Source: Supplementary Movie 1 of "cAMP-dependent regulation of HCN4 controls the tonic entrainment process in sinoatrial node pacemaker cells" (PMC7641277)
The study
The authors made knockin mice (HCN4FEA) whose HCN4 pacemaker channel cannot be regulated by cAMP, and compare them with wild-type (WT) mice, from single SAN cells to the whole animal, to test what this regulation does in heart rate control.

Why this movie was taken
It is the WT recording in a set imaging calcium in pacemaker cells within the intact SAN network; other movies show HCN4FEA tissue or WT tissue treated with a peptide that blocks cAMP binding to HCN channels. The tissue is a whole-mount SAN explant from a 12-week-old female mouse, loaded with the calcium dye Fluo-4 AM (green, brighter when calcium rises) and kept at 28 °C with blebbistatin, used in the study to eliminate motion artefacts. Single-panel 2D laser scanning confocal movie, 20x water lens; the methods give 28 frames/s for about 10 s. No clock or scale bar is visible; the SAN region filmed (head, body or tail) is not stated.

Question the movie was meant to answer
What calcium signals occur in the cells of a WT SAN, and how are they arranged in space and time?

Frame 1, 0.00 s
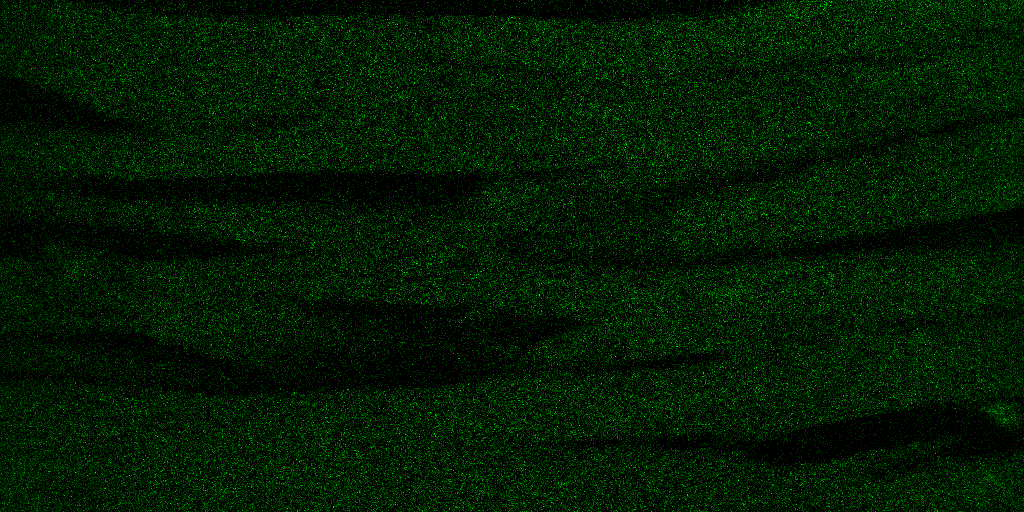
The sinoatrial node is a network of electrically coupled pacemaker cells, seen here as long, roughly parallel strands of Fluo-4-loaded cells separated by dark clefts that are probably connective tissue or out-of-plane or poorly loaded cells. In pacemaker cells generally, HCN4 current and other inward currents, including that from Na⁺/Ca²⁺ exchange, depolarise the membrane during diastole until L-type and T-type calcium channels fire an action potential. Calcium entry then triggers ryanodine receptors to empty the sarcoplasmic reticulum, and SERCA and the exchanger clear the calcium again. A shared action potential should therefore appear as a near-simultaneous flash across coupled cells, whereas local release or waves would stay within single cells. Here cAMP can still regulate HCN4, so this tissue sets the baseline for asking whether every cell joins the shared rhythm; blebbistatin uncouples calcium from contraction.

At this moment the network looks quiet. Fluorescence is low and fairly even along the strands, with no wavefront or brightly firing cell, which fits low cytosolic calcium between beats. A small brighter patch beside one cleft could be local calcium release, or simply a small cell or nucleus holding more dye; only its behaviour over time can tell.

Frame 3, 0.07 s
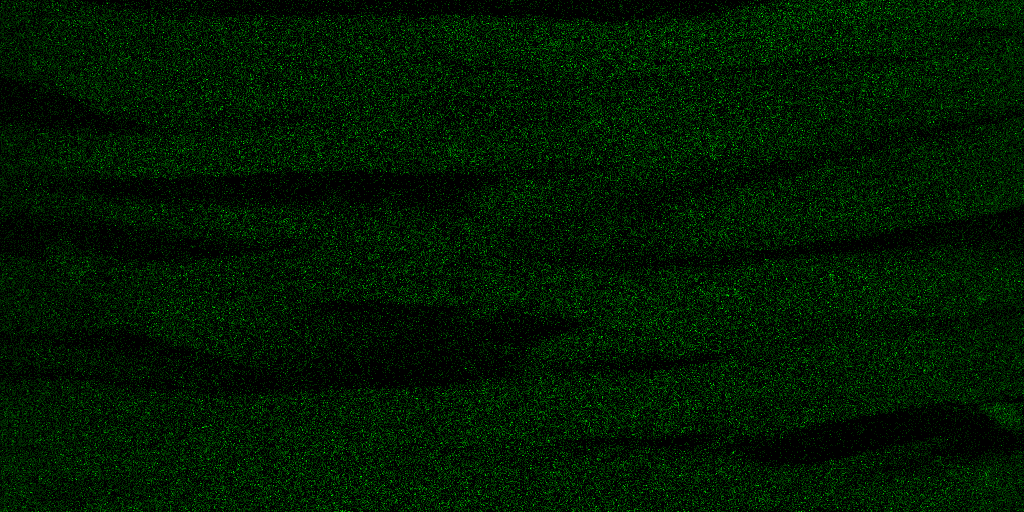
The cells are probably still clearing calcium left from a beat just before recording began. Fluo-4 signal dips slightly over these 70 ms, in all the strands together and with no moving front. A shared decline is what SERCA and the Na⁺/Ca²⁺ exchanger would produce as they lower cytosolic calcium after a common action potential. The drop is small against the noise, though, so early dye bleaching or a laser drift could also explain it; a later flash followed by a similar decline would favour clearance. If so, the first frame showed the tail of a transient rather than full diastolic rest.

No cell fires and no wave or spark stands out from the noise, so any late-diastolic local release is absent or below what this recording can resolve. The bright patch beside the cleft stays in place without spreading, which leans towards a dye-rich cell or nucleus rather than a brief spark, but 70 ms is too short to settle it.

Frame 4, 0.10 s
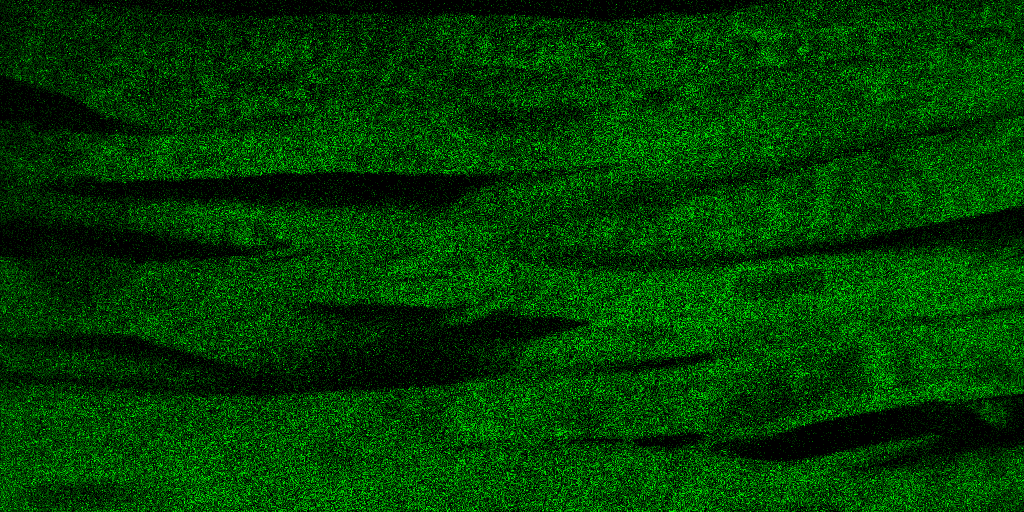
The coupled pacemaker cells have fired together: within one frame interval, about 34 ms, Fluo-4 signal jumps across nearly every strand, far above the earlier drift. This fits a shared action potential opening calcium channels, with entry amplified by ryanodine receptor release. No wavefront is resolved, probably because electrical conduction through gap junctions crosses this field within a frame; a calcium wave spreading by diffusion would be much too slow.

Not every cell responds equally. A blunt-ended, elongated patch beside the right-hand cleft, and a few similar patches elsewhere, look dim among bright neighbours. The right-hand patch did not stand out at rest and has roughly doubled its signal, while its neighbours have roughly tripled theirs. It has therefore joined this beat, with a smaller or slower calcium rise; later frames must show which.

The bright patch beside the lower cleft hardly changes and is now outshone, which further weakens the local-release reading and suggests a dye-rich cell not joining this beat, perhaps a non-myocyte.

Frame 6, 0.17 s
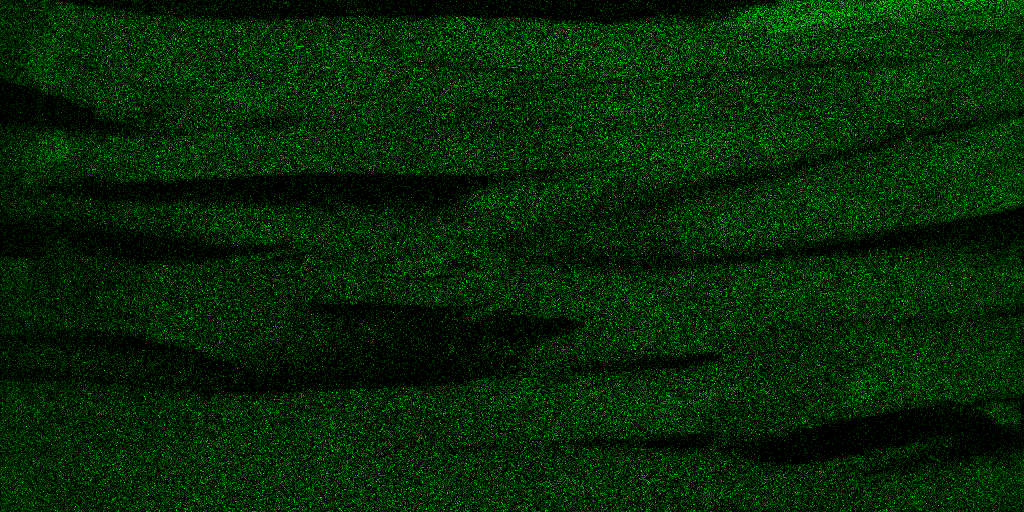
The pacemaker cells are already clearing calcium from the shared beat. Fluo-4 signal falls strongly along nearly every strand within about 70 ms, with no wave left behind, as expected if ryanodine receptors close while SERCA and the Na⁺/Ca²⁺ exchanger remove calcium. A slight shift of the tissue may add to the drop by changing focus.

The fall is not simultaneous. The strands on one side dim first, while a cell group at the opposite margin brightens after the others and is still the brightest now. That could mean later activation or slower clearance there, but line-by-line scanning could also produce much of this gradient, and the shift may have brought that group into view.

The right-hand patch has not changed much since the flash and now slightly outshines the nearest part of its strand, which has lost most of its rise. Its calcium transient is smaller and slower, so it may be a cell with weaker release or slower removal. It could also be a nucleus: in rat ventricular myocytes nuclear calcium rises late and decays slowly (PMC6373492). No separate local release is resolved.

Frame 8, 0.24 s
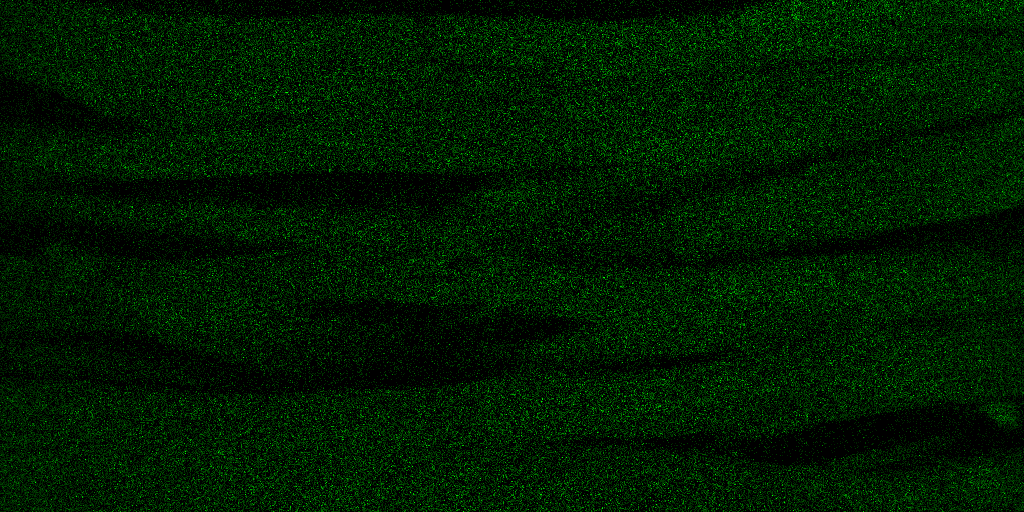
The pacemaker cells are approaching rest, with SERCA and the Na⁺/Ca²⁺ exchanger probably having removed most of the calcium from the shared beat. Fluo-4 signal keeps falling in all the strands, with most of the loss in the first of these two frame intervals. Such slowing is expected because removal weakens as cytosolic calcium falls. This decay after a clear flash also supports reading the dip at 0.07 s as the tail of an earlier beat.

The late-bright cell group at the upper margin dims sharply and now stands only slightly above its neighbours. That argues against much slower clearance there, leaving later activation, scan timing or the earlier shift in focus. A small bright spot within a left-hand strand also fades into its surroundings, so it could be a cell region late in the beat or brief local release.

The patch beside the lower cleft stands out again as the myocytes dim, as expected of a dye-rich cell outside the beat. No new wave or firing is resolved.

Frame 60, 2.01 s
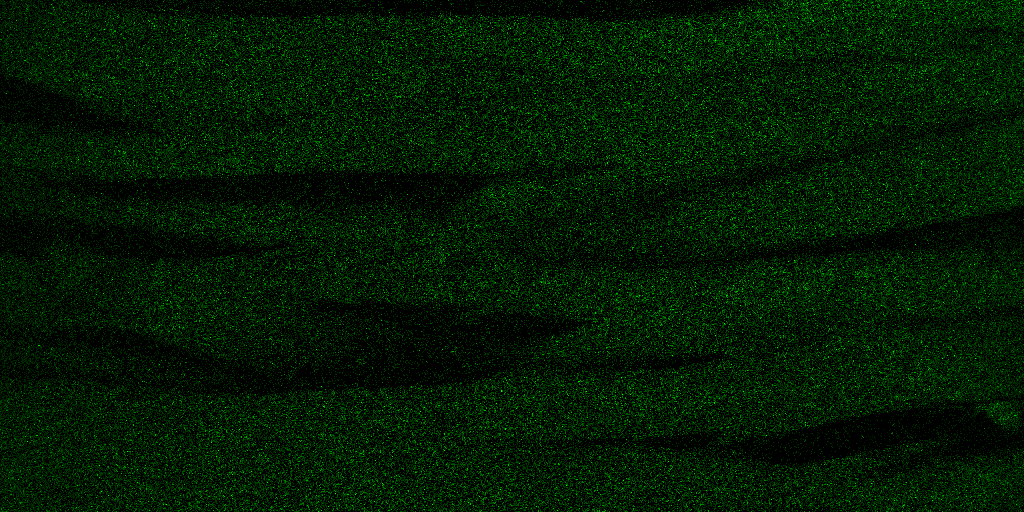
The pacemaker network is still firing as a shared rhythm. It is close to rest here after a flash at 1.88 s that rose within one frame across nearly every strand, again with no resolved wavefront. Calcium then cleared over about 130 ms, most of it in the first two or three intervals. Seven evenly spaced cycles fit between the flashes at 0.10 and 1.88 s, so one cycle lasts about 0.25 s, or about 237 beats per minute at 28 °C.

Cell-sized patches start dim among bright neighbours, and some fill in one frame later, as the neighbours fade. Line scanning cannot easily explain patches enclosed by bright cells, so delayed or slower calcium rises seem likelier, perhaps from weaker coupling or release. The upper-margin group also peaks late again, making a one-off focus shift unlikely, though small beat-linked movement remains possible.

Resting signal is slightly lower than at 0.24 s, probably through fuller clearance or bleaching. The bright patch beside the lower cleft stays nearly steady, so it is probably outside the rhythm. No separate local release is resolved.

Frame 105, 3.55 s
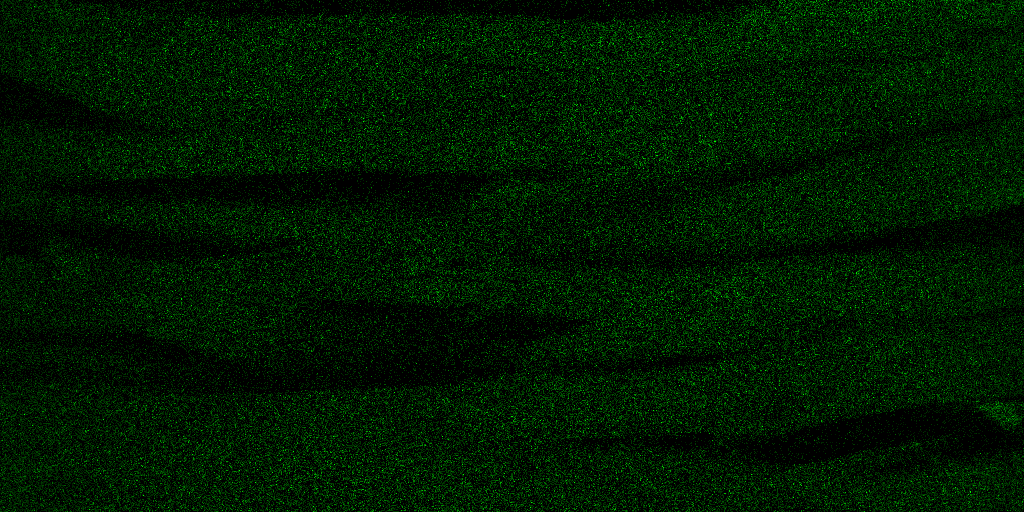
The pacemaker network still beats as one and is again close to rest at 3.55 s. The latest beat began at 3.38 s about 1.5 s after the one at 1.88 s, which fits six further cycles at an unchanged rate. Calcium again cleared within about 140 ms, fastest at first, and resting signal has fallen slightly, probably through bleaching.

This beat appeared in the lower strands one frame before the upper ones. Firing partway through a line scan could produce that split, so it does not establish conduction across the strands.

At the onset, however, cells at the same scan level formed a mosaic of bright and dim patches, so their calcium rises were not perfectly synchronous. A dim patch above the lower cleft brightened one frame later as its neighbours faded, while the upper-margin group again stayed bright longest. Recurrent lateness suggests stable differences in coupling, excitability or calcium release. No cell clearly failed to join, and no separate local release is resolved.

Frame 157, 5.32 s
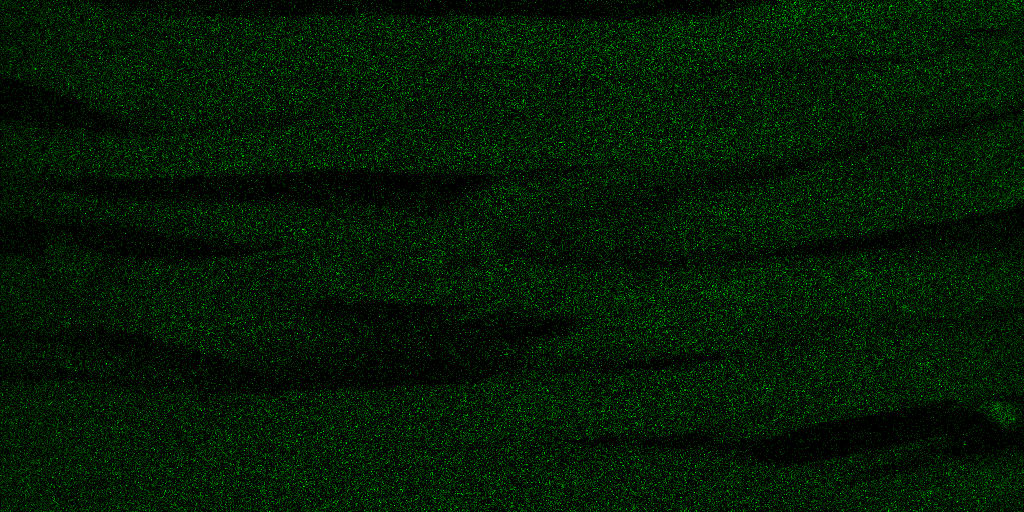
The pacemaker network keeps the same shared rhythm. The beat at 5.15 s follows the one at 3.38 s by about 1.77 s, or seven cycles of roughly a quarter second, with no sign of a changing rate. Calcium again clears steeply over the first two or three frame intervals and then slowly. The network is close to rest at 5.32 s, and resting signal continues its slight fall, probably through bleaching.

One local calcium release now stands out. At 4.88 s a small round spot in the uppermost strand nearly doubled its signal while the cells around it were still at rest; the whole network fired in the next frame, when the spot rose less than its surroundings. This fits ryanodine receptors opening locally late in diastole and briefly depleting or inactivating their store. In isolated sinoatrial cells such releases drive inward exchanger current (PMC3695077), but one spot cannot be shown to have triggered this beat.

The cells again rise as a mosaic, with enclosed dim patches above the lower cleft and in the upper-left strands that blend in a frame later, probably through a delay of milliseconds. The upper-margin group lingers again, and the patch beside the lower cleft stays lit between beats.

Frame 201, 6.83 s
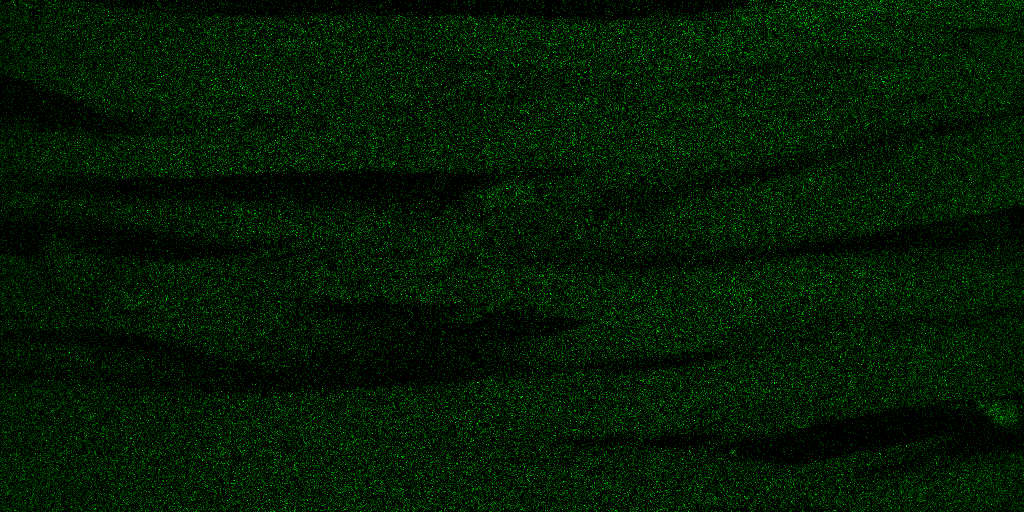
The pacemaker network still fires as one. The beat at 6.69 s came about 1.54 s after the one at 5.15 s, or six cycles near a quarter second, so any rate change is below what the frame timing can resolve. Calcium again clears steeply, then more slowly. The rhythm holds while resting signal drifts down only slightly, as bleaching would produce.

A second local release appeared at 5.90 s, again in the uppermost strand, close to the first and one frame before the network fired. Its recurrence near the same place late in diastole makes chance noise unlikely, although a small cell or cell region firing early could look similar.

Lateness reappears within strands. The upper strands start as a bright and dim mosaic that fills in one frame later, and one end of a middle strand brightens after the rest of it, on the same scan lines. That favours real delay, perhaps from weaker coupling or slower release. The upper-margin group again peaks late.

A patch beneath a left-hand cleft stands out faintly at rest but does not flash, so it may, like the steady patch by the lower cleft, be outside the rhythm. A faint spot at the middle cleft's tip follows each beat and fades before the next, so it is slow clearance or a small shift of the cleft edge rather than spontaneous release.

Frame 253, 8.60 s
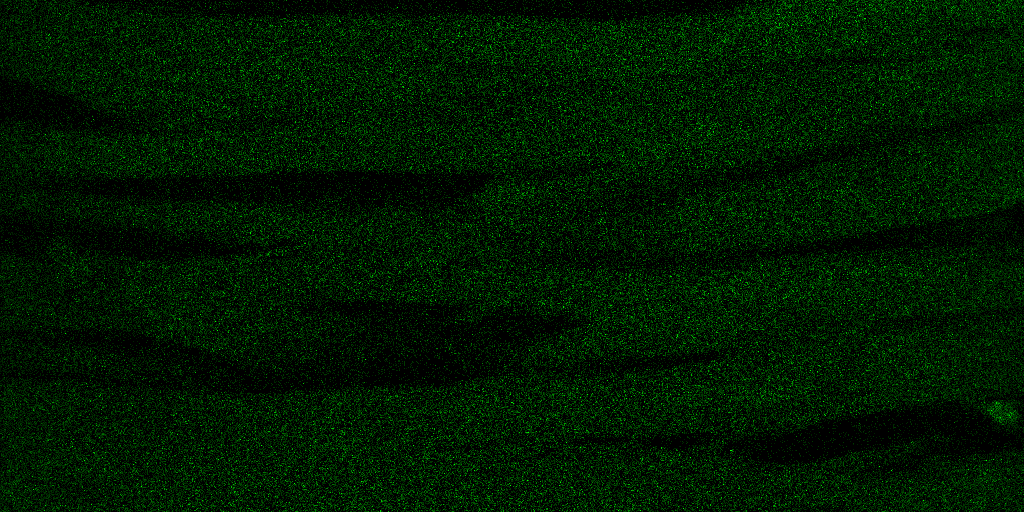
The pacemaker network has kept its shared rhythm to near the end of the recording. The beat at 8.46 s follows the one at 6.69 s by about 1.77 s, or seven cycles near a quarter second. Calcium again rises within one frame and clears within about 140 ms, while resting signal keeps drifting down slightly, as bleaching would produce.

A third small local release appeared in the uppermost strand at 7.13 s, between the earlier two sites. It faded before the network fired about 70 ms later, and its site then rose less than its surroundings. A cell merely firing early would not be expected to behave this way, so this strengthens the reading of ryanodine receptor release late in diastole.

Synchrony is again imperfect. An elongated dim patch beneath the right-hand cleft blends in one frame later as its neighbours fade, but a wedge-shaped patch above the lower cleft remains dim then and blends in only near rest. Lateness there varies: after the beat at about 7.95 s part of that strand was still bright when its surroundings had faded. The upper-margin group again lingers.

The steady patch beside the lower cleft shifts slightly sideways with each beat and returns, showing residual movement. It keeps its brightness through the cycle but is brighter than at the start, so a slow calcium rise or focus drift is possible there.

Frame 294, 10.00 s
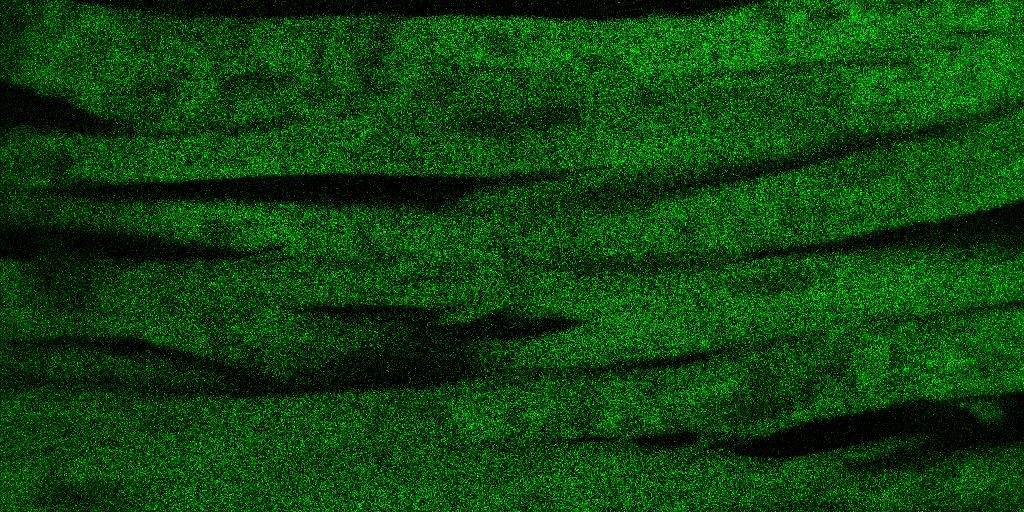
The pacemaker network has fired again, and calcium is near its peak in almost every strand. Two consecutive beats, about a quarter of a second apart, show the cycle directly: the beat seen at 9.76 s had largely cleared by 9.86 s, the cells then rested, and the next rise began at 9.97 s. The rhythm therefore still matches the first sampled beats.

The lower strands again lit first, one frame before the rest, as a beat starting mid-scan would produce. Just above the lower cleft, small patches brightened before the cells around them. One is still among the brightest at 10.00 s and has led its neighbours in many earlier beats. Averaged over the beats, however, it rises in step with the strands above and below, while the cells on either side rise 5 to 8 ms later. It is therefore not a leader of the network; the cells beside it are late, perhaps through weaker coupling or slower release.

Dim patches persist in the upper strands; whether they fill in cannot be judged yet. The upper-margin group lingered after the 9.76 s beat. The steady patch shifted slightly with both beats without clearly dimming.

Overall, this WT tissue shows shared, regular transients with small, recurring timing differences between cells, and only rare local releases before a beat.

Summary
The sinoatrial node works here as a coupled pacemaker network. Each shared action potential probably opens calcium channels and triggers ryanodine receptor release, so Fluo-4 rises in nearly all strands within one or two frames. SERCA and Na⁺/Ca²⁺ exchange then probably clear the calcium. The first full beat begins at 0.10 s, is falling by 0.17 s and nears rest by 0.24 s. The same steep-then-slow decay recurs after beats at 1.88, 3.38, 5.15, 6.69 and 8.46 s, and the network is firing again at 10.00 s.

The recording holds 40 beats with none missed or extra. The cycle is about 0.25 s, or roughly 237 beats per minute, and changes by no more than about 1 beat per minute. After allowing for scan timing, most strands rise within about 5 ms of each other. Resting signal falls slowly throughout, by about 8% above background, while transient size falls less; bleaching probably explains most of this, so calcium entry and removal appear balanced.

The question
The movie answers it largely. The dominant signal is a brief, regular transient shared across the network. Contrast between 0.00 or 2.01 s (near rest) and 10.00 s (near peak) shows its extent. Within that rhythm, some cells rise 5 to 12 ms late, and some patches have smaller, slower transients, such as the elongated one beside the right-hand cleft.

Local signals are rare. Three small spots in the uppermost strand brightened just before a beat, at 4.88, 5.90 and 7.13 s. No propagating wave was found. In a companion HCN4FEA recording, the same search finds many local events between beats, so they would have been seen here if common. A few patches appear outside the rhythm, but none is proven to be a silent pacemaker cell. Frame rate and noise still hide smaller events and conduction direction, and one WT tissue cannot show what cAMP regulation contributes.

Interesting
First, cells in the strand above the lower cleft rise late in beat after beat, except for a small patch that keeps time with the strands on either side. Their delay varies between beats. A thin group at the upper margin is later by only about 3 ms, but has large transients and lingers. Weaker coupling, slower release or a different cell identity could explain this; small movement may contribute. I am fairly sure of the lateness, not its cause. Fast voltage imaging, then connexin and HCN4 staining of the same cells, would test this.

Second, the three pre-beat spots lie close together. At 4.88 and 7.13 s the site then rose less than its surroundings as the beat began, as a locally depleted or inactivated store would. They are probably late-diastolic ryanodine receptor releases, which in isolated sinoatrial cells drive inward exchanger current (PMC3695077). I am fairly sure they are real, but not that they influence the beat. Faster imaging with and without ryanodine would test this.

Third, a patch beside the lower cleft is clear at rest (0.00, 6.83 s) but does not flash. It shifts sideways with each beat, keeps its brightness through the cycle, and brightens by about a fifth over 10 s. It may be a dye-rich non-myocyte or a non-firing pacemaker cell; the slow rise could be calcium or focus drift. I am fairly sure that it is outside the rhythm. HCN4 and fibroblast markers, with a calcium-insensitive reference dye, would test its identity.

